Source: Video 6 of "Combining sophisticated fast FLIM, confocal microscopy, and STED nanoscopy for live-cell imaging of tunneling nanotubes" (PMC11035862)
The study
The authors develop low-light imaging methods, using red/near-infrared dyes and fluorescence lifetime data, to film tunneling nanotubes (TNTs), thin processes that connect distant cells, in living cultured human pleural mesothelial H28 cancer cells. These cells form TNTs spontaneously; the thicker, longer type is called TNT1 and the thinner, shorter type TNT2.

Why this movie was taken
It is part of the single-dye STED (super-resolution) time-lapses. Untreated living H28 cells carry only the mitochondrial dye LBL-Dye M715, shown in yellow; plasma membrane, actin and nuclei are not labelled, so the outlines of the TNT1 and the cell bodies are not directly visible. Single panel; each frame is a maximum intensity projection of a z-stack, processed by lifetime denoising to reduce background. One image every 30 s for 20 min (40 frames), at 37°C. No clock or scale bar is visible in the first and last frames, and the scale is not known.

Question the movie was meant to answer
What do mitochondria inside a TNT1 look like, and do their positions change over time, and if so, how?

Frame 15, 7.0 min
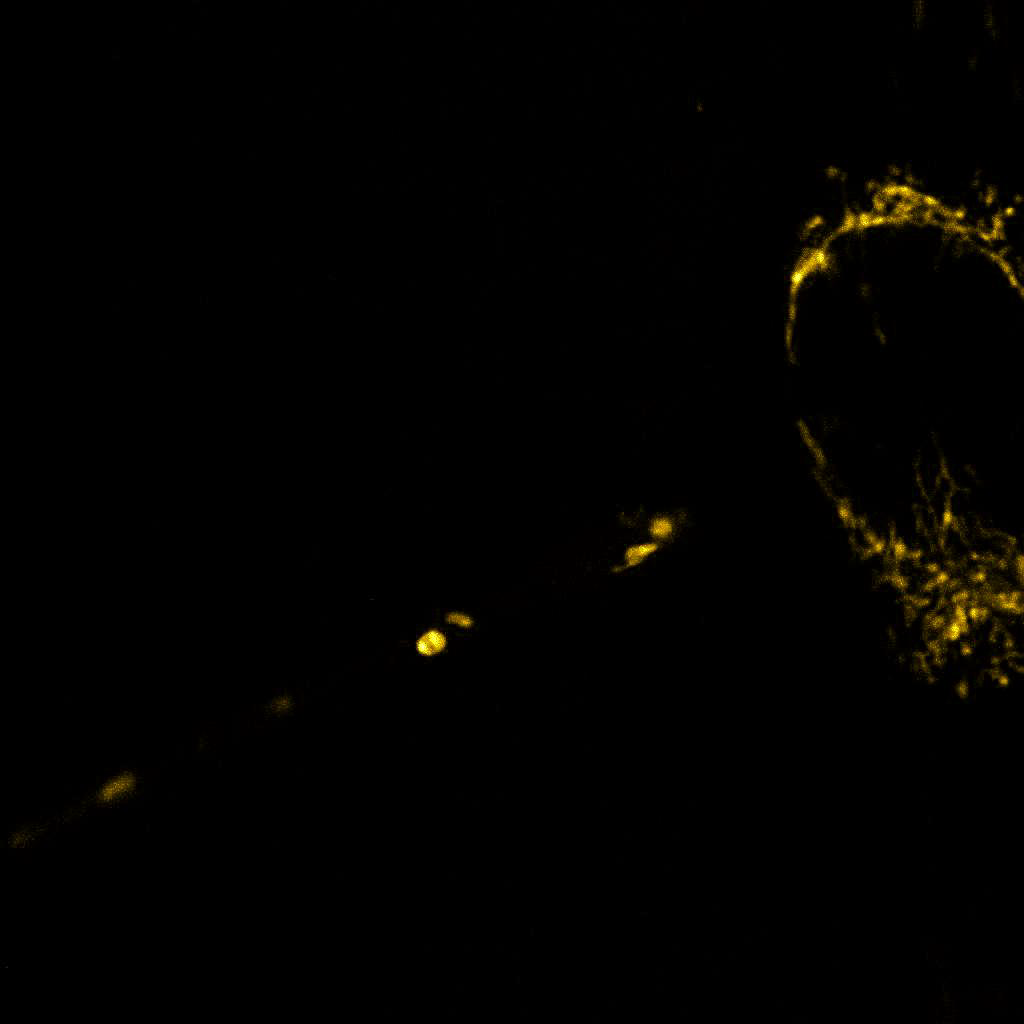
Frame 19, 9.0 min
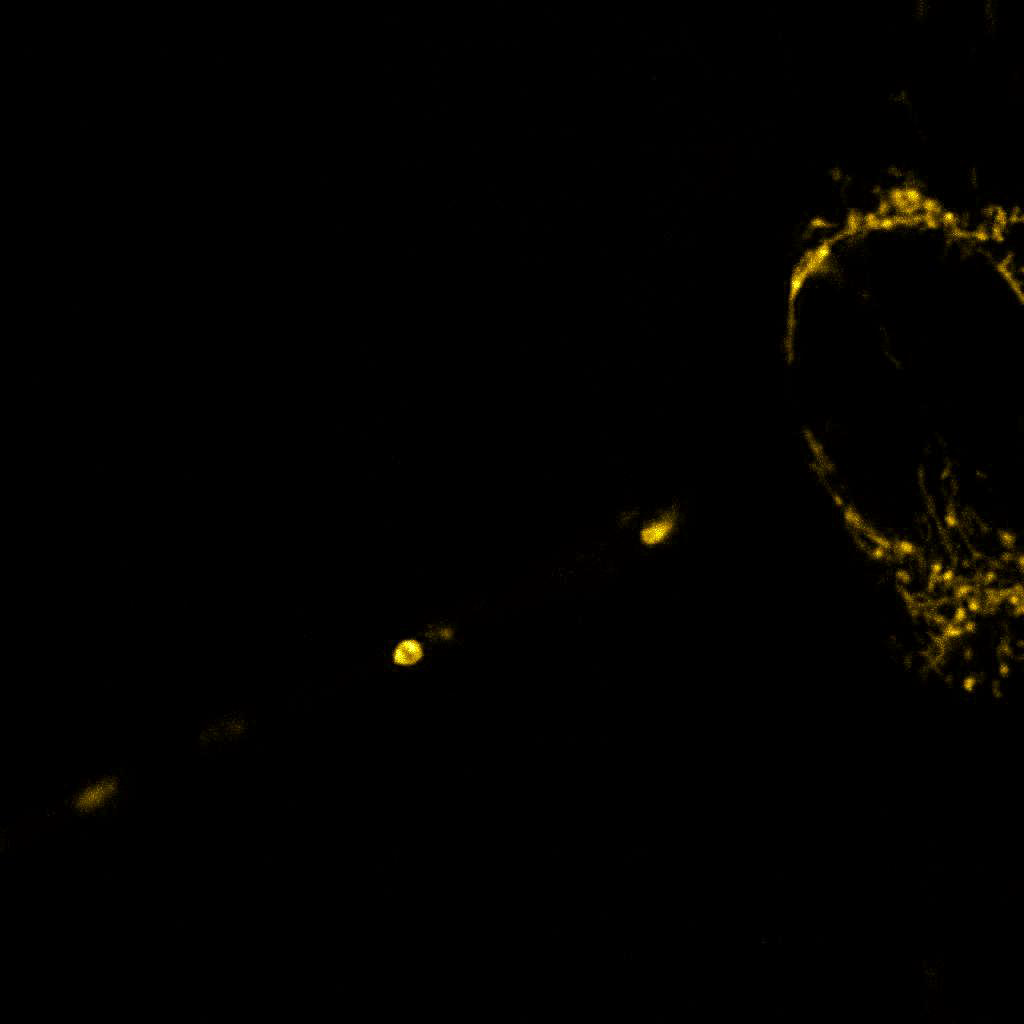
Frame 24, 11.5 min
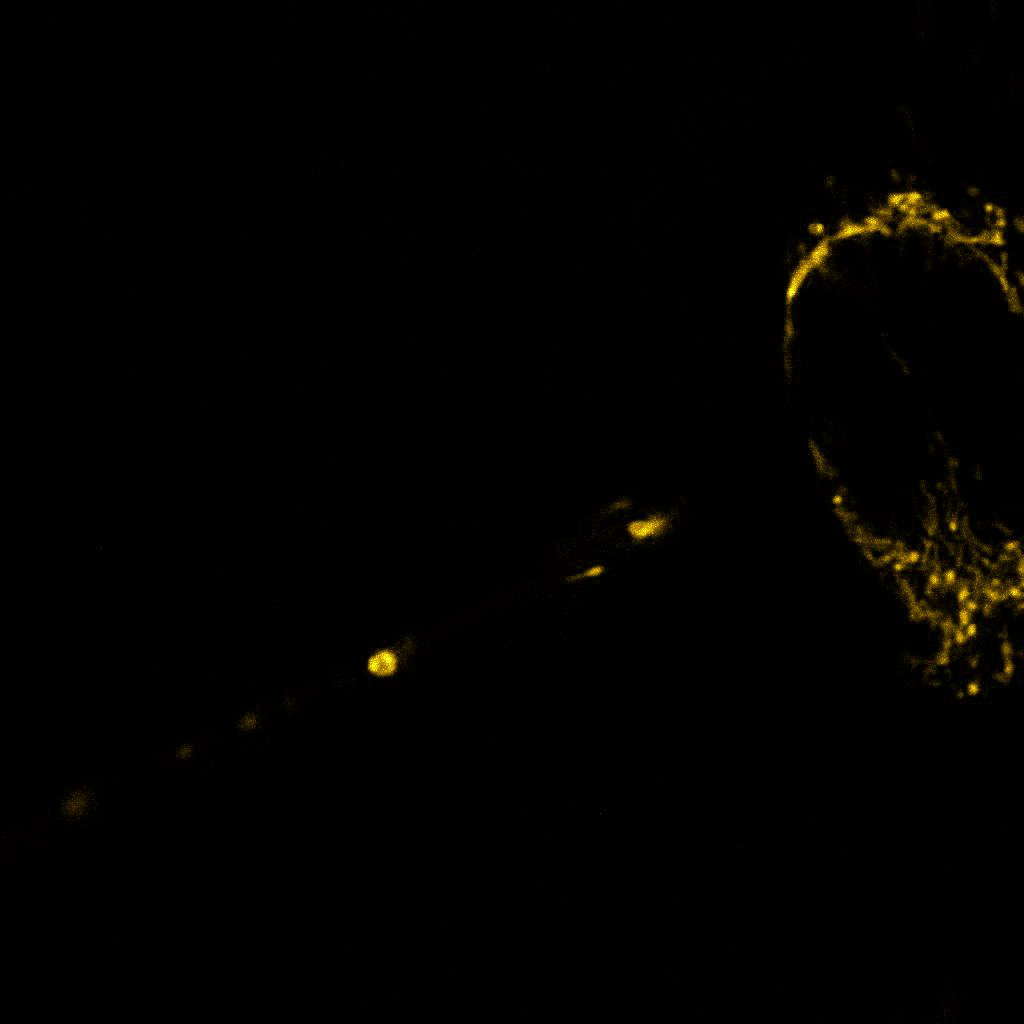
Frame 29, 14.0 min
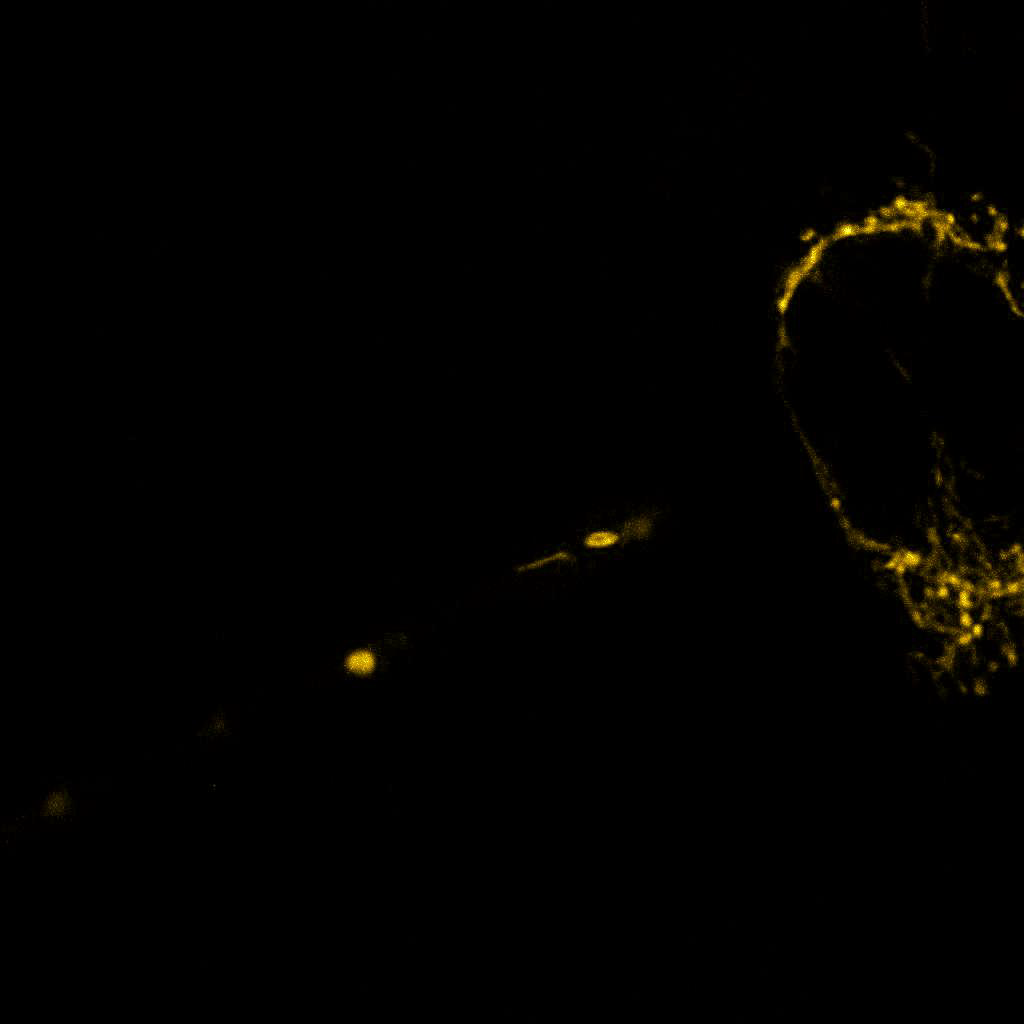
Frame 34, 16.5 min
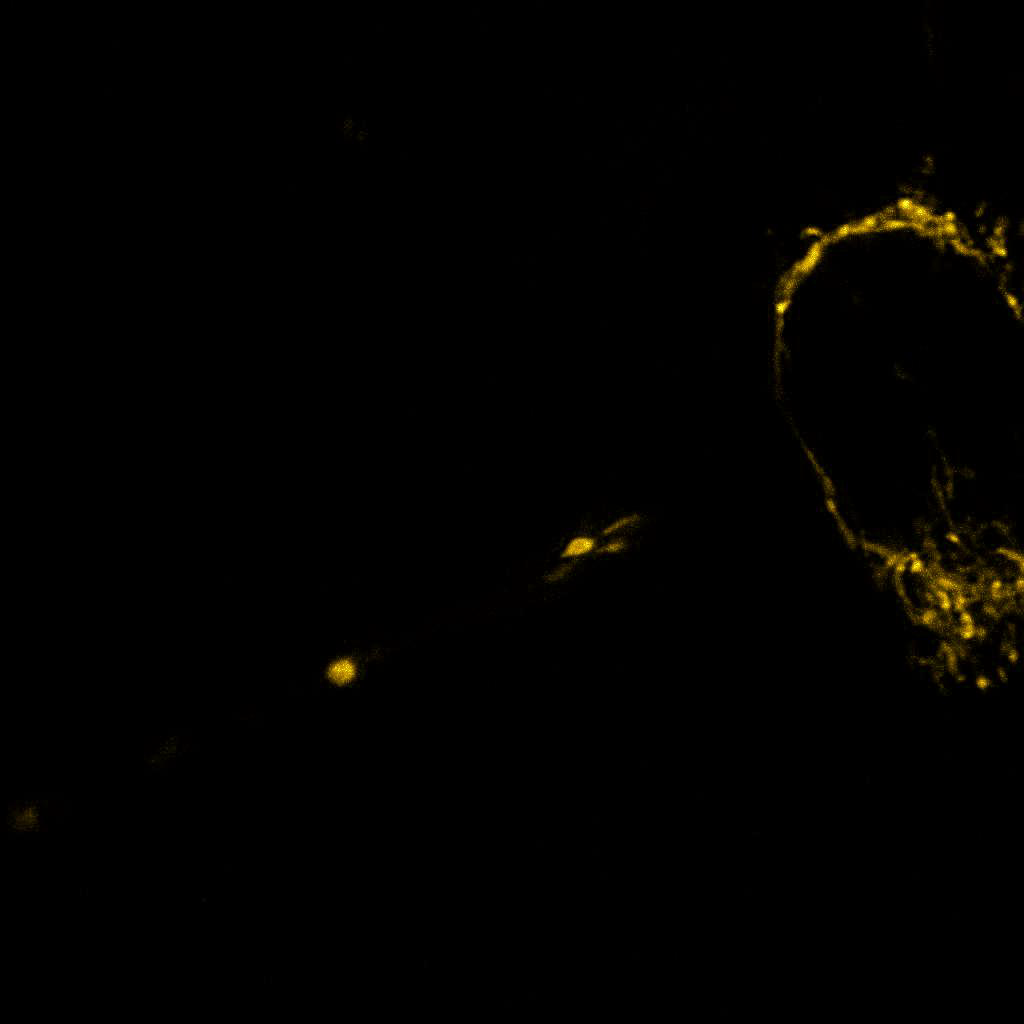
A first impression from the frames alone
Two distant mitochondria creep outward while keeping almost the same spacing. From 5.0 to 16.5 min both bodies move outward by about a tenth of the field width. By eye their separation changes by only a few per cent. Before about 5 min the ring moves more than the farthest body, so the shared motion seems to begin after an independent phase. Faint dots between them move at other rates. One inference is two transport modes: slow carriage by the tube membrane, actin or a sliding microtubule bundle, plus fast motor runs. Equal but independent slow pulling is the main alternative. The earlier notes found their individual steps barely correlated, which weakens the carrier idea at 30 s resolution.

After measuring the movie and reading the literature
Two mitochondria drift alike, without proven coupling
In the one pair seen, two mitochondria about 23 micrometres apart in a thin bridge between cells crept outward by almost the same distance, but their speeds changed out of step, so the steady spacing gives no sign that one rigid carrier moves both.

First, what this movie cannot say: it has no mark on membrane, actin or microtubules, and only one such pair, so neither the force nor the reason for matching mean speeds is testable.

The movie shows mitochondria inside one TNT1, a thick bridge leaving a cancer cell. The first reader saw a ring-shaped mitochondrion and the farthest one creep outward at fixed spacing, and suggested that one structure carries both.

The creep is real in this one pair. Between 5.0 and 16.5 min the bodies moved 7.7 and 7.4 µm, with spacing 23.5 µm varying by 1.8% (scale). The cell's network shifted at most about 0.55 µm, so drift does not explain it.

A rigid shared carrier is disfavoured. Spacing shrank by about 1.6 µm and recovered; the ring slowed from 0.77 to 0.54 µm/min while the far body sped up from 0.63 to 0.80, though this depends on the split point. A simulated rigid carrier keeps spacing two to three times tighter and correlates 2-min movements at 0.3-0.8; observed, zero. Shuffled steps give equally steady spacing in 69% of trials. As a positive control, a companion 2.5 µm behind the ring does show coupled movement. The supposed onset at 5 min is absent.

Several results point the other way. Ring and far keep spacing better than the other two pairs tested; another pair, A4 and the far body, correlates weakly (p 0.05-0.09, uncorrected); and the tube-mouth signal also shifts outward after frame 19. The companion shows that local co-movement exists. In V4 Nile Red texture creeps toward both cells at speeds that vary along the tube. Stretching or local flow therefore remains open, although a rope-like tube may simply be twisting. In V3, the one pair measured moved at different times, and one actin mark moved while another stayed still. Kept spacing repeated in neither of the two testable movies.

The source paper already plots the ring's steady track and the stepwise neighbour (Fig 6A3-A4), not the far body or the spacing. Similar slow speeds are published for nanotubes in other cells, with microtubule motors involved, and bulk carriage beside fast runs is known in growing axons.

I conclude that these are most likely two slow movers without detectable coupling (about 70%, inference). The finding is ordinary. More pairs, or marks bleached into the tube, would decide the rest.

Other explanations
1. One rigid carrier for both bodies, 23 µm apart; about 5%. FOR: nearly equal net travel. AGAINST: a simulated shared path with measured localisation noise gives spacing SD 0.12-0.22 µm, range up to 0.96 and 2-min correlation 0.32-0.83; observed 0.41, 1.61 and 0.00. Change of speed difference is 0.40 µm/min against at most 0.09. The 30-s correlation is uninformative: a true carrier gives -0.31 to 0.55. Noise was simulated as white, so slow shape changes could soften this.
2. Stretching or locally flowing carrier, different speed by place and time; about 22%. FOR: in V4 (1 tube, Nile Red) texture drifts toward both cells, -14 through 0 to +6 px per 40 s along the tube, 8 of 9 windows with correlation 0.5-0.7; the companion moves with the ring; the mouth signal shifts outward late; A4-far correlation 0.65. AGAINST: A4 runs backwards between the two outward movers; in V3 one actin mark moves 8 px/min while another 60-100 px away is still (dye bleed-through not excluded). V4's rope-like tube also moves sideways, so twist could mimic drift; its first window gave no usable match (0.17). The model can fit almost any two tracks.
3. Stage or cell drift; about 1%. AGAINST: cell network shifts at most 0.55 µm against over 7 µm travelled.
4. Tracking error from fading; about 2%. AGAINST: scatter mostly below 1 px against 107 px of travel.

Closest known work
Nearest: PMC11035862 (source, passages and figures opened): same ring, same slow and stepwise modes. What is left as new is only the pair's spacing, which shows no coupling.
PMC5833423 (passages opened): mitochondria in membrane nanotubes between heart cells, mean 17.5 nm/s (about 1.05 µm/min), saltatory, slowed by microtubule loss or KIF5B knockdown. Same speed class; no spacing test in the passages read.
PMC11011538 (passages opened): B-lymphoma TNT mitochondria, 28 nm/s (about 1.7 µm/min), kinesin and myosin VI involved; no spacing test in the passages read.
PMC5544698 and PMC3823856 (passages opened): in growing axons docked mitochondria advance in bulk (about 18 µm/h in the first) beside fast runs; the first labels microtubules. Same two-mode idea, shown there with evidence; here about 40 µm/h, a TNT, no structural label.
PMC6334941 (abstract only): theory of solid bodies in membrane tubes.
Searches on shared cargo motion in TNTs found no direct match in titles and abstracts.

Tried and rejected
Onset of coupling at 5 min: rejected; spacing is equally tight from frame 2. Weak 30-s step correlation as evidence against a carrier: rejected, since a simulated carrier gives the same. Tube mouth as a still reference: withdrawn; its signal moves outward after frame 19. Stage and cell drift: rejected. First V4 kymograph lost the tube as it moved sideways; redone with the ridge traced per frame. Missing pairs and a positive control were added in checks.

